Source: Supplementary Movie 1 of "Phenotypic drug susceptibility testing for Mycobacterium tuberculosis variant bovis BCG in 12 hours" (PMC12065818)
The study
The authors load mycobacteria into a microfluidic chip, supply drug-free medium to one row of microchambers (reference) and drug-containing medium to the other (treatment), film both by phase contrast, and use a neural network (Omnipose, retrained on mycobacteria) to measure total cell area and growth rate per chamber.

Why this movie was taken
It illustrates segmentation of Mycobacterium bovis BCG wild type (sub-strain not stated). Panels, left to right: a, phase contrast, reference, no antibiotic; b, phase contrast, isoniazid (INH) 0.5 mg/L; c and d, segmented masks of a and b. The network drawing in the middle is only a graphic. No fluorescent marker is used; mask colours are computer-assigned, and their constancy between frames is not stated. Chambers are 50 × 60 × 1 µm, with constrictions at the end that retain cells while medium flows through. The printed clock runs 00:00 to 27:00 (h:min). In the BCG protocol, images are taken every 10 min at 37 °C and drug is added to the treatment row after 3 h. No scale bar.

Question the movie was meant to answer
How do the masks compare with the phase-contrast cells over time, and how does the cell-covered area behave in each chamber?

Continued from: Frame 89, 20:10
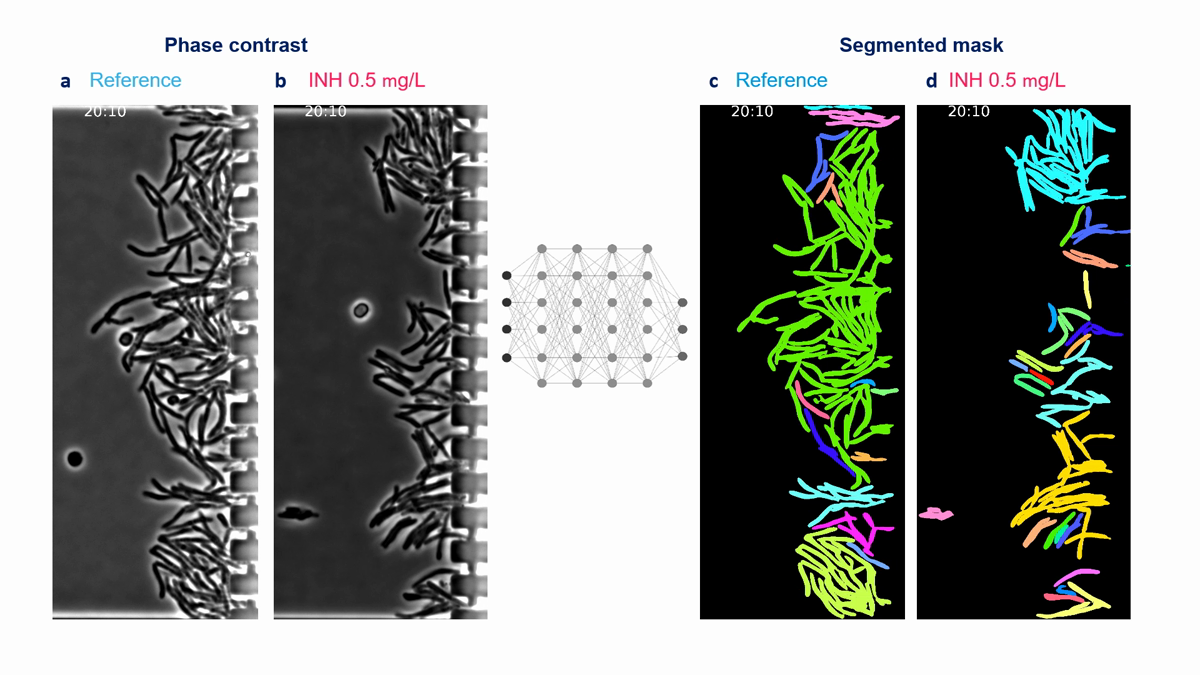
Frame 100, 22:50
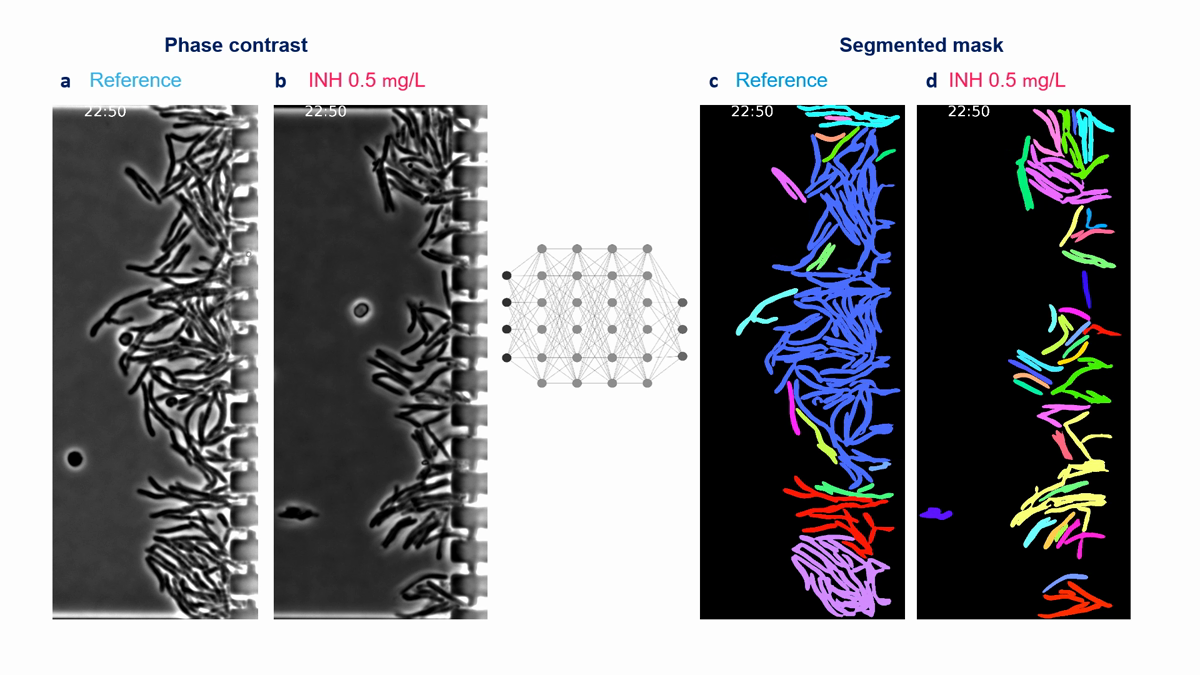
The untreated population's outer scaffold partly collapses inward. The upper rods hold their open frame until 22:10. By 22:20 the long rod linking the outermost rods to the pile has swung in, and by 22:50 the group packs more tightly beside the barrier. A waxy contact probably slipped under growth pressure or retaining flow; V-snapping is possible, but no division is resolved. The stranded outer pair, two rods lying side by side, stays away from the barrier despite the flow, so surface adhesion or contact with the shallow chamber's walls probably holds it. The outline locally retreats while covered area keeps rising, to nearly 60% above its 03:10 level, so edge advance is a poor measure of growth. Near the opposite end, the gap beside the rounded sheaf fills, consistent with further elongation.

The isoniazid-row rods remain intact and nearly fixed. If drug entered at 03:00, almost 20 hours of exposure leaves their covered area within about a tenth of its 03:10 level, consistent with sustained growth inhibition. Their extra labels, including the upper cluster's outer rod, reflect split contacts, not new cells.

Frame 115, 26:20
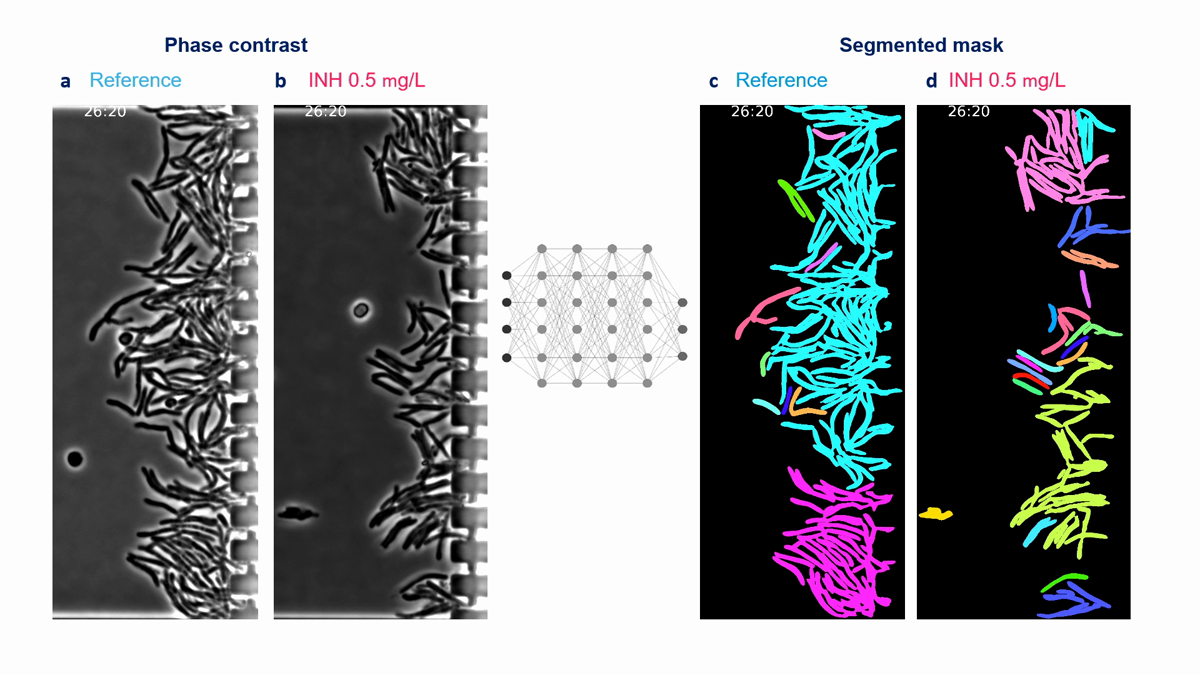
The untreated population gives another clear candidate division. On the chamber-facing edge of the loose lower group, a long, separately outlined rod keeps its length until 25:30. By 25:50 two shorter rods meet there at a sharp angle, one jutting into the open chamber, and they hold that pose at 26:20. This fits V-snapping, in which the shared outer wall tears on one side and the daughters hinge. Two rods already end to end and then bent by flow remain possible, especially because rods of the next group along the barrier also swing during the same 20 minutes.

The rounded sheaf also loosens, its outer rods splaying into the chamber as the gap toward its neighbours fills, consistent with continued elongation. Reference covered area is now about three quarters above its 03:10 level.

The isoniazid-row rods stay intact and in place. If drug entered at 03:00, more than 23 hours of exposure has allowed a gain of only about a tenth, supporting growth inhibition without showing death. Their large merged label at 25:50 reflects closing contacts, not growth.

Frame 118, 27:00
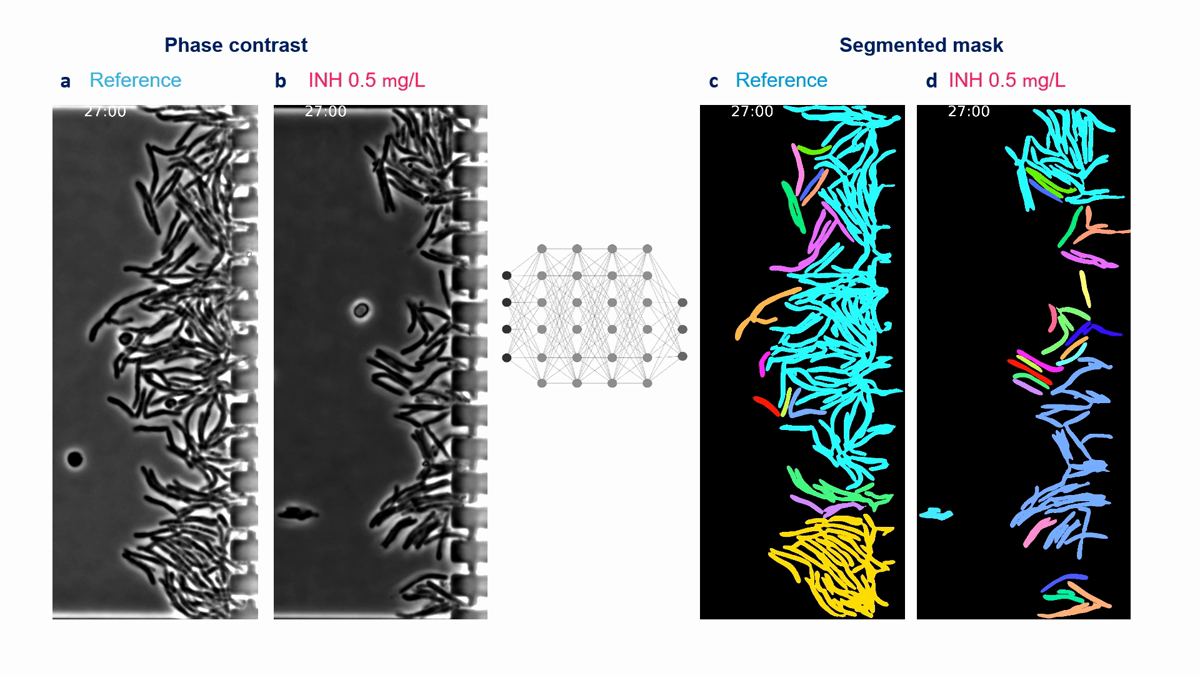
The untreated population's upper pile shifts once more. Between 26:30 and 26:40 a long rod that hung from the uppermost rods slides outward along the pile and closes on the stranded outer pair, which pivots steeper with little net displacement, probably around a local adhesion point. The rods that fell inward at 22:20 stay in, so this is a new slip nearer the chamber's upper end and not a reversal of that collapse. Ten minutes is too short for growth to move cells this far; stored strain from polar elongation probably released as a waxy contact slipped, though V-snapping or flow could contribute. The candidate division below keeps its sharp angle, fitting hinged daughters without proving division.

The reference ends as a crowded, nearly continuous band covering twice its starting area, about three quarters more than at 03:10, which corresponds to a doubling time near 29 h. The isoniazid-row rods stay intact and nearly fixed. If drug entered at 03:00, a day of exposure has allowed a gain of only about a tenth. This supports inhibition of growth; killing would need a regrowth test. Labels regroup even around stationary rods, so summed mask area, not label number, is the useful readout.

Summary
*Mycobacterium bovis* BCG grows by adding envelope at its poles. In other work, KatG-activated isoniazid blocks InhA, starving that envelope of mycolic acids. Until 03:00 both populations gained about a tenth in covered area. At 03:10 both rearranged within ten minutes, probably disturbed by flow at the medium switch. Afterwards the untreated rods crowded outward against the retaining flow: a tripod-like group sprang open between 04:00 and 04:20, collapsed between 17:10 and 17:30, and gave way to a broader mass after a second jump between 18:20 and 18:40. The upper scaffold folded inward between 22:10 and 22:20, and a separate slip nearer the chamber's end followed by 26:40. Slow elongation probably loaded adhesive contacts that then slipped, although flow and V-snapping could contribute. By 27:00 the reference was a crowded, nearly continuous band with twice its starting area. The isoniazid-row rods made small pivots until about 09:00, then stayed nearly fixed and intact. If drug entered at 03:00, a day of exposure produced no comparable expansion or obvious lysis. This supports growth inhibition, but does not show killing.

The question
Largely answered for these two chambers. The masks follow the rods and their movements well throughout. Touching rods share labels that split and merge, so labels do not count or track cells. One compact body, the treatment clump and intermittent tails at the constrictions add small area errors, and focus adds larger ones: treatment area steps down by about a tenth at 03:10, when even the motionless clump's mask shrinks, and the treatment rods look different in the single unfocused image at 10:00. From 03:10 to 27:00 reference area rises steadily by about 75%, a doubling time near 29 h, somewhat slower than the 18–24 h reported for BCG in rich medium (PMC5871693). Treatment area rises by about 10%, close to its scatter of several per cent, and has already separated from the reference by 10:00. With one chamber per condition, the exact onset of inhibition and the segmentation accuracy remain unmeasured.

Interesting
First, one rod of the isolated reference pair lengthens about 1.85-fold by 27:00, barely before about 04:00 and then steadily, extending beyond the junction at one end and toward the pile at the other, while its short partner hardly lengthens. This shows elongation away from the crowd and unequal growth of touching cells; whether they are siblings is unknown. Confidence is high for the lengthening, moderate for the partner's arrest. Fluorescent D-amino acid labelling would show which poles are active.

Second, rods become two shorter ones, or fold sharply in two, within 10–20 minutes: in the treatment chamber at 01:00–01:20, before the probable drug entry, and in the reference at 13:30–13:50, 15:20–15:40 and 25:30–25:50. V-snapping, a fast mechanical separation of mycobacterial daughters (PMC5871693), could explain them and help trigger the pile's sudden rearrangements. Confidence is moderate, because two end-to-end rods could simply bend. Faster imaging with a membrane or septum marker would resolve division, and flow could be varied separately.

Third, isoniazid-row rods retain their shape through 27:00 despite little growth. Growth arrest may precede loss of envelope integrity, or the cells may be tolerant. Confidence is high for persistence, low for viability. Drug washout with regrowth imaging, plus propidium iodide, would distinguish these outcomes.

